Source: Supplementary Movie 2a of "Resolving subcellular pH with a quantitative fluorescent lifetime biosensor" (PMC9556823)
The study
The authors use the fluorescence lifetime of the protein mApple, which depends on pH, to measure pH in compartments of live cultured cells, with a trained neural network (StarDist) to detect single vesicles.

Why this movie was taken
It follows cells over time with a drug. Live mouse NIH-3T3 fibroblasts express mApple fused to TMEM106b, a late endosome/lysosome protein. They are most likely treated with 100 nM bafilomycin A1, an inhibitor of the V-ATPase proton pump; the caption does not name the treatment, and the companion movie 2b is probably the untreated control. Left: confocal lifetime image coloured by pH (red = high, blue = low). Middle: vesicles detected automatically, each coloured by its mean pH (scale in corner). Right: phasor plot of the pixels, where the cloud's colour shows photon frequency (red = high, blue = low) and the overlaid curved line is the pH colour scale; positions further right mean lower pH. Clock in minutes, 0 to 60, 13 frames (about 5 min apart if evenly spaced). Scale bar probably 10 µm, as in the matching figure.

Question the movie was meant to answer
Does the pH of the labelled vesicles change over the hour, and if so how, when and in which vesicles?

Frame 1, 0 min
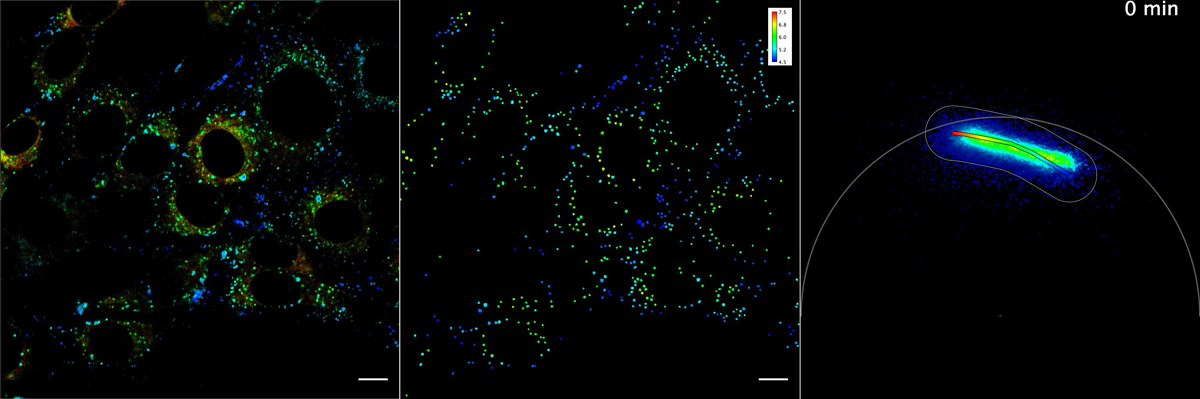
These fibroblasts keep their late endosomes and lysosomes acidic with the V-ATPase, which spends ATP to pump protons inward, while counter-ion fluxes limit the opposing voltage and protons continually leak out. Low pH activates lysosomal hydrolases and drives proton-coupled export of digestion products. The mApple on TMEM106b presumably faces the lumen, where the protein's C-terminal domain lies (PMC12268641), so its lifetime reports the pH there. If the treatment is bafilomycin, it blocks the pump and leaves the leak unopposed, so the rate at which pH rises would reveal how much each vesicle depends on continuous pumping.

At 0 min the vesicles hold widely different pH values, from about 4.5 to 6.3, and the pixels stretch along most of the phasor's pH trajectory. Vesicles far from any nucleus, scattered or in a few tight clusters, read about 5.0 at the median, whereas those next to nuclei read about 5.7. Other work reports peripheral lysosomes as less acidic (PMC12864862) or no different (PMC8205096), so this pattern is notable. Part of it is probably an overlap effect: several cells carry a diffuse, near-neutral haze around the nucleus, probably newly made TMEM106b in the ER, and where that haze is weak the difference shrinks from about 0.7 to about 0.3 pH unit. The many strongly acidic vesicles suggest that pumping is still intact, or only just blocked.

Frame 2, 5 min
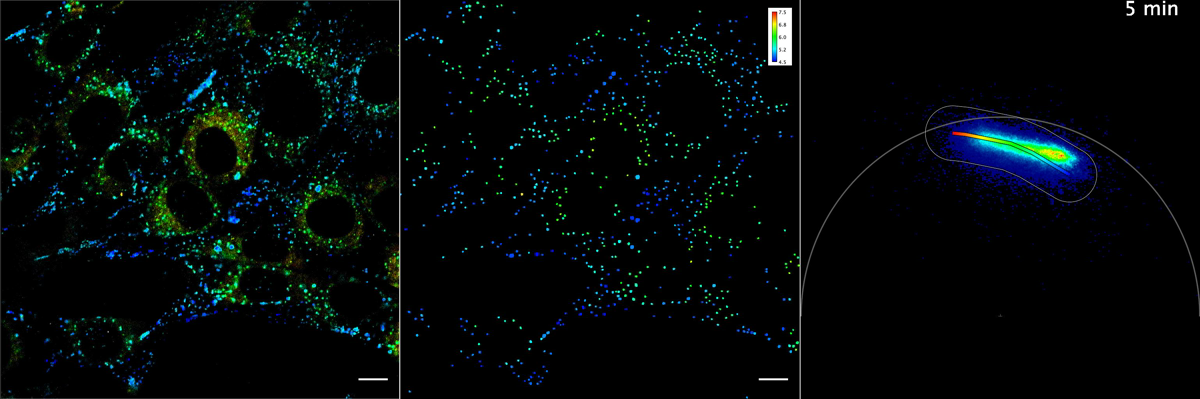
The vesicles have not lost their acidity. The pump either is still working or has been blocked too briefly for the proton leak and lumenal buffering to show a rise. Vesicles far from nuclei still read about 4.9 at the median and those next to nuclei about 5.4, while the densest part of the phasor cloud has moved toward low pH, opposite to what pump block predicts.

I doubt this means that individual lysosomes acidified. Strings of acidic vesicles now fill thin cell extensions and line cell margins that were nearly empty at 0 min; such wholesale appearance across many cells within 5 min suggests that the optical section now samples flatter, more basal cytoplasm. Outward transport along microtubules could contribute, but perinuclear vesicles remain abundant. The near-neutral perinuclear haze is also weaker, which removes the neutral arm of the cloud. The companion cells, probably untreated, lose some of their haze in the same 5 min, so its fading need not be a drug effect; focus or bleaching of a slowly replaced pool could cause it. The acidic-periphery pattern persists here and in those companion cells, so it is probably a real feature of this line, though haze may exaggerate it.

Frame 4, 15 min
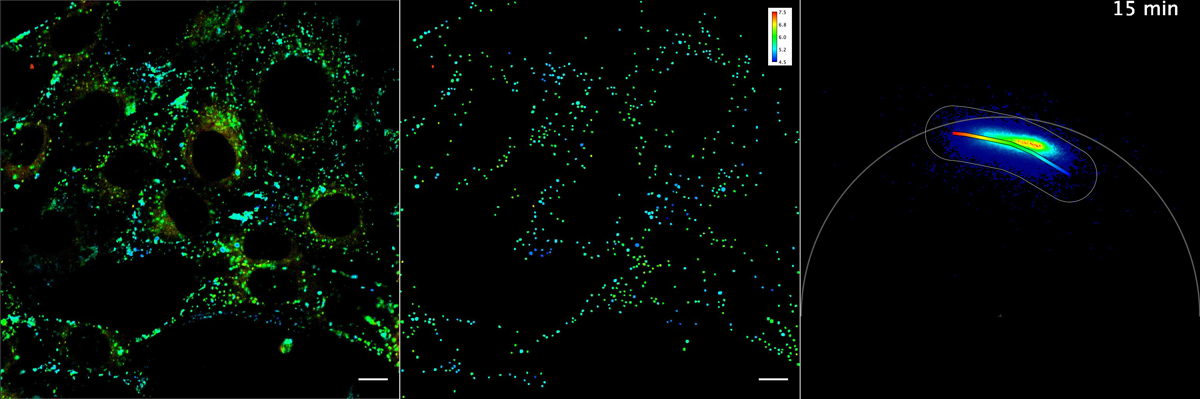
The late endosomes and lysosomes are now losing acid, as expected if the V-ATPase is blocked and protons leak out without replacement. Peripheral vesicles have risen from a median near 4.9 at 5 min to about 5.5, most now reading 5.2–5.8, while perinuclear ones rise less, from about 5.4 to 5.7, so the population converges. The phasor's densest region shifts stepwise toward higher pH at 10 and 15 min. A change of optical section cannot easily explain this, because a recognisable flattened cluster between the nuclei persists and climbs from about 4.8 through 5.05 to 5.4 in place.

The most acidic vesicles probably change most because they have the steepest proton gradient and depend most on pumping. A rise from pH 4.8 to 5.5 cuts free protons about fivefold, yet takes minutes because lumenal buffers keep releasing bound protons. Several large, ring-shaped vesicles still read about 5.0–5.3; a large volume per membrane area, lower leak or stronger buffering could delay them.

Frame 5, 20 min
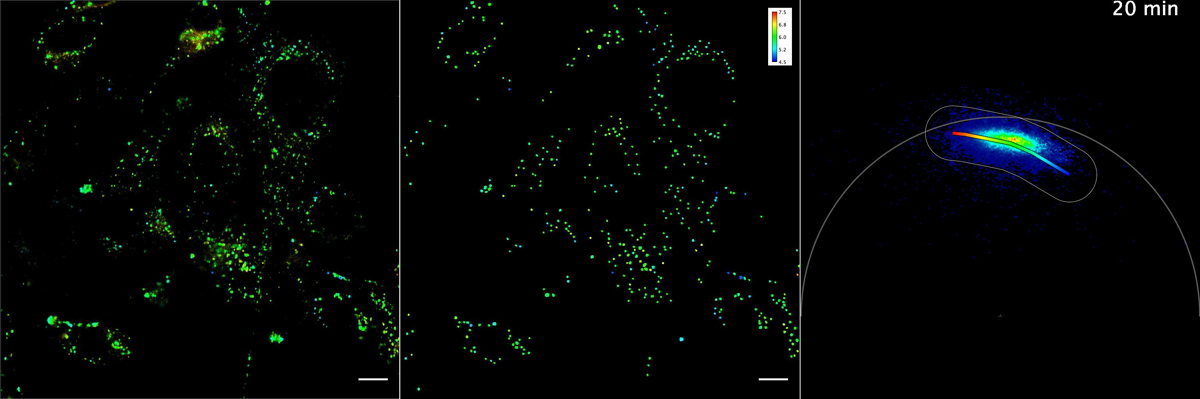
The lysosomes are probably still losing protons, but only part of this frame's pH jump can be credited to that. Most detected vesicles now read about 5.7–6.2, few remain near 5, and the densest part of the phasor cloud has shifted again toward higher pH.

At the same time, vesicles have vanished from thin margins and between cells, along with the flat acidic clusters and large ring-shaped vesicles, while several nuclei keep their places. Lysosomes could not all be destroyed or gathered inward within 5 min, so the optical section has probably moved up, out of the basal cytoplasm. That removes the most acidic vesicles and raises the average by itself.

The fairest test is the vesicles around nuclei still in view: those encircling the large nucleus shift modestly from mixed 5.3–5.9 toward 5.6–6, which supports continued proton leak. Whether the slow ring-shaped vesicles have caught up cannot be judged here.

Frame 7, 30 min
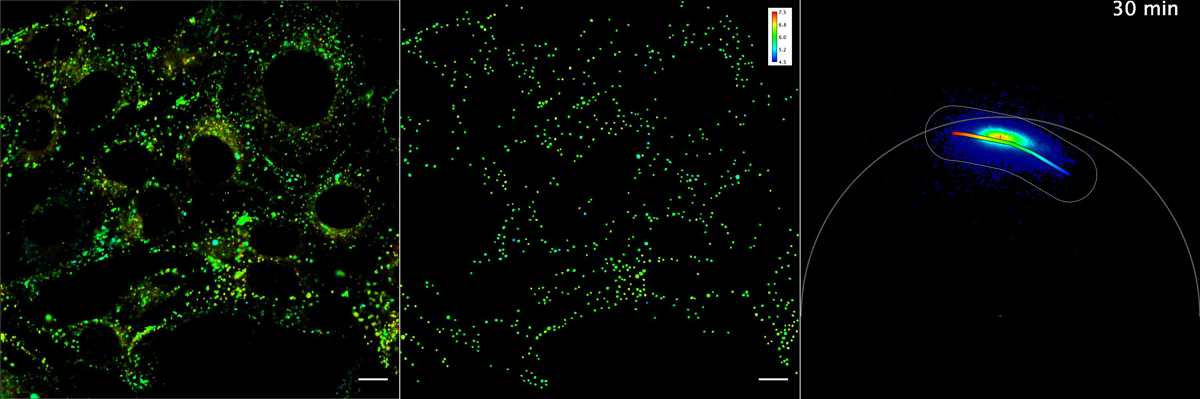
The late endosomes and lysosomes have continued to lose protons, and the peripheral ones have clearly taken part. The optical section again cuts through broad nuclei and thin cell margins, so the vesicles that dropped out of view at 20 min can be judged. Vesicles far from nuclei read about 4.9 at 5 min but about 6.0–6.1 now, indistinguishable from the perinuclear ones, so the earlier acidic-periphery pattern has gone. Sampling a different depth cannot explain this, and the flattened cluster between nuclei has itself reached about 6.0.

The densest part of the phasor cloud keeps moving toward higher pH, but by less between 25 and 30 min than in the steps before; returning perinuclear haze probably adds some of that shift. The rise may be slowing because a smaller proton gradient drives less leak. A large round vesicle between nuclei, near 5.4, and a patch beside one dim cell, about 5.6–6.1, still lag, so emptying remains uneven. That dim cell's diffuse, apparently acidic signal could be autofluorescence.

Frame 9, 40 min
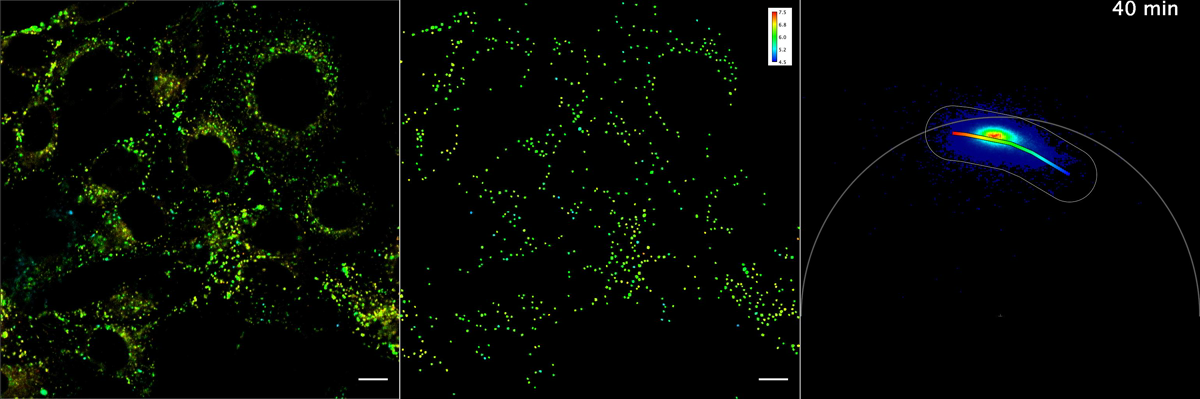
The late endosomes and lysosomes are still losing protons, but slowly, and the acidic laggards are becoming fewer. Most vesicles now read about 6.0–6.5, the median having gained about 0.2 in 10 min, and the densest part of the phasor cloud makes only small steps toward higher pH. The patch beside the dim cell has risen from about 5.9 to 6.15, and the large round vesicle between nuclei from about 5.4 to 5.7 while staying recognisable, so these lysosomes are probably delayed rather than resistant.

Vesicles remain separate puncta, so the rise does not reflect wholesale rupture. Their lumens still seem more acidic than typical cytosol (about pH 7.2); a shrinking gradient, remaining buffer or incomplete pump block could explain the slow approach. In other work, many lysosomal hydrolases lose activity at such pH, so digestion is probably impaired.

The dim cell's diffuse, apparently acidic signal barely changes while its neighbours rise, which strengthens the autofluorescence explanation. A bright spot beside it and a handful of scattered vesicles also remain near 5.1–5.2.

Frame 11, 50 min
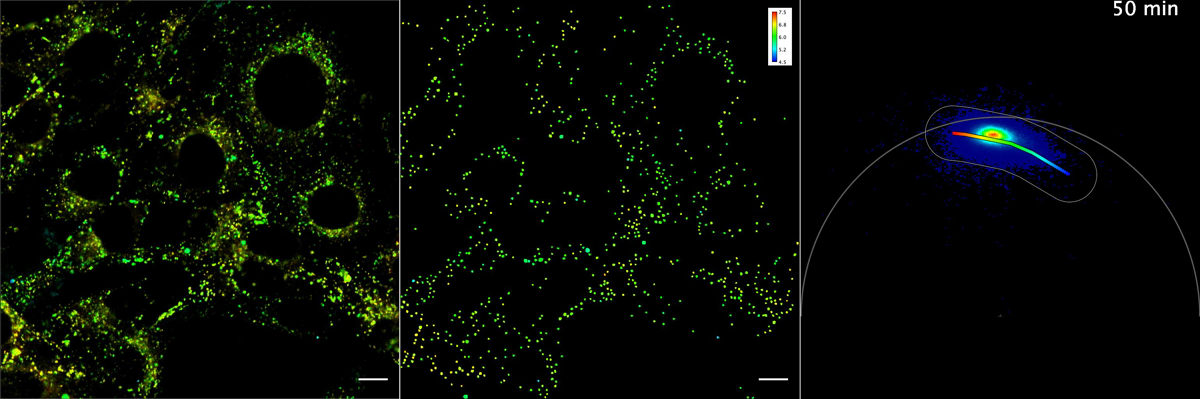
The late endosomes and lysosomes are now losing protons only slowly. The median vesicle has gained about 0.1 pH unit since 40 min, half the gain of the previous 10 min, and the densest part of the phasor cloud takes only a slight further step toward higher pH. Most vesicles read about 6.0–6.6, and only one or two still read near 5.1. The optical section has shifted again, bringing in more vesicles and broader nuclei, so the extra puncta are not newly made. The vesicles around the large nucleus, still in view, hold at about 6.15, which supports a real slowing, though not yet a proven endpoint.

If the pump is blocked, leak has probably slowed as the gradient shrank; trapped lumenal charge or residual pumping could also hold pH below that of the cytosol. Several large, round vesicles still read about 5.6–5.9, including the recognisable one now at the end of a row along a long cell margin, consistent with slower emptying when volume is large relative to membrane area. In the dim cell's region, faint patches retain a low apparent pH among ordinary vesicles near 6, which still fits autofluorescence.

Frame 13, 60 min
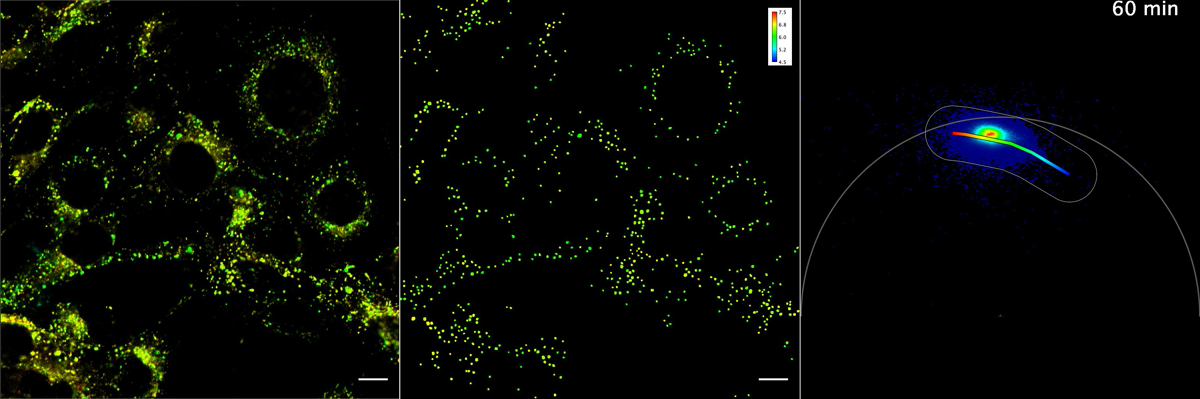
The late endosomes and lysosomes are still losing protons in a slow tail rather than sitting on a flat plateau. Most vesicles read about 6.1–6.7, the median having gained another 0.1 pH unit since 50 min, and the most acidic 5% now sit at or below 6.0 instead of 5.9. Some of that creep could be sampling, since vesicles thin out between cells while perinuclear ones and haze remain, as if the section had moved up. But the vesicles around the large nucleus also gain about 0.1.

A stronger sign is the large vesicle at the end of the row along a long cell margin. It stays recognisable and climbs from about 5.6–5.7 at 50 min to 6.0, mostly in the last 5 min, which suggests delayed emptying rather than resistance. Its smaller neighbours in the row mostly hold at 6.0–6.2, while several nearby cells read about 6.4, so leak, buffering or residual pumping may differ between cells. The faint low-pH patches have shrunk, but what remains still reads low, as autofluorescence would.

Over the hour the vesicles rose from a broad 4.5–6.3 to a narrow 6.0–6.7, fastest between about 5 and 20 min and most in the acidic periphery. The companion cells, probably untreated, stay near a median of 5.1 throughout, so instrument drift does not explain the rise. That fits V-ATPase block.

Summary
Late endosomes and lysosomes stay acidic because the V-ATPase pumps protons in as fast as they leak out; counter-ion fluxes and lumenal buffers set how quickly pH shifts when pumping stops. At 0 and 5 min these fibroblasts held vesicles across about pH 4.5–6.3, with the most acidic mainly in the periphery and a few clusters. The median vesicle then rose from about 5.1 at 5 min to 5.5 at 15 min and 5.9 at 20 min. By 30 min peripheral and perinuclear vesicles both read about 6.0. The rise slowed but did not stop: medians were about 6.2, 6.3 and 6.4 at 40, 50 and 60 min. The vesicles remained separate puncta, so they lost protons without wholesale rupture. This is what V-ATPase block would produce: leak runs unopposed, then weakens as the gradient shrinks. Shifts in optical section changed which vesicles were sampled, notably at 5 and 20 min, but do not explain the overall rise. In the companion movie, probably of untreated cells, focus also wanders, yet the median stays between about 5.0 and 5.2 for the whole hour.

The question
Yes, vesicle pH rises, by about 1.3 units at the median after 5 min. The population changes from broad and partly very acidic to narrow and mildly acidic. The rise is fastest between about 5 and 20 min (roughly 0.05 unit per minute, partly inflated by the focus shift at 20 min) and about fivefold slower after 40 min. Vesicles far from nuclei change most, from about 4.9 to 6.4–6.5, perinuclear ones less, from about 5.4 to 6.4, and some large vesicles late. Frames 0, 15, 30 and 60 show the rise, and 40 to 60 the slow tail. The movie answers clearly that pH rose and roughly when. It answers only partly which vesicles changed, because few can be followed individually through the focus shifts; a flattened cluster between nuclei and one large round vesicle can. The steady companion cells rule out drift of the instrument or of unperturbed cells over the hour. The movie cannot itself name the drug or its target.

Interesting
1. The periphery begins more acidic than the perinuclear region, here and in the companion cells, whereas other work reports the opposite (PMC12864862) or no difference (PMC8205096). Peripheral lysosomes may pump more strongly or leak less here. Perinuclear haze explains part of it: where haze is weak the difference falls from about 0.7 to 0.3 unit. The difference also vanishes by 30 min, as expected if pumping helped to maintain it. I am moderately sure of a small real difference. Untreated z-stacks with haze subtraction and a second pH probe would test it.

2. The pH slows in the mid-6 range, below a typical cytosolic value of about 7.2, but is still creeping up by about 0.1 unit per 10 min at the end. Residual pumping, trapped lumenal charge or a slow leak down a shrinking gradient could explain this. I am confident of the slowing but not that it is a plateau. Higher inhibitor doses, longer imaging, and nigericin or a protonophore would separate these, with calibration checked in place.

3. A few large round vesicles lag. One can be followed for half an hour, from about 5.4 at 30 min to 5.7 at 40, 5.7–5.8 at 50–55 and 6.0 at 60, always behind its neighbours. Low membrane area per volume, strong buffering or low leak could slow it. Across the detected vesicles, size and pH are essentially unrelated after 20 min, so size alone is not a general rule, although touching vesicles blur that comparison. I have low to moderate confidence in the size explanation. Tracking vesicles in 3D, with size and expression level measured, would test it; TMEM106b overexpression itself enlarges lysosomes in neurons (PMC12016085).

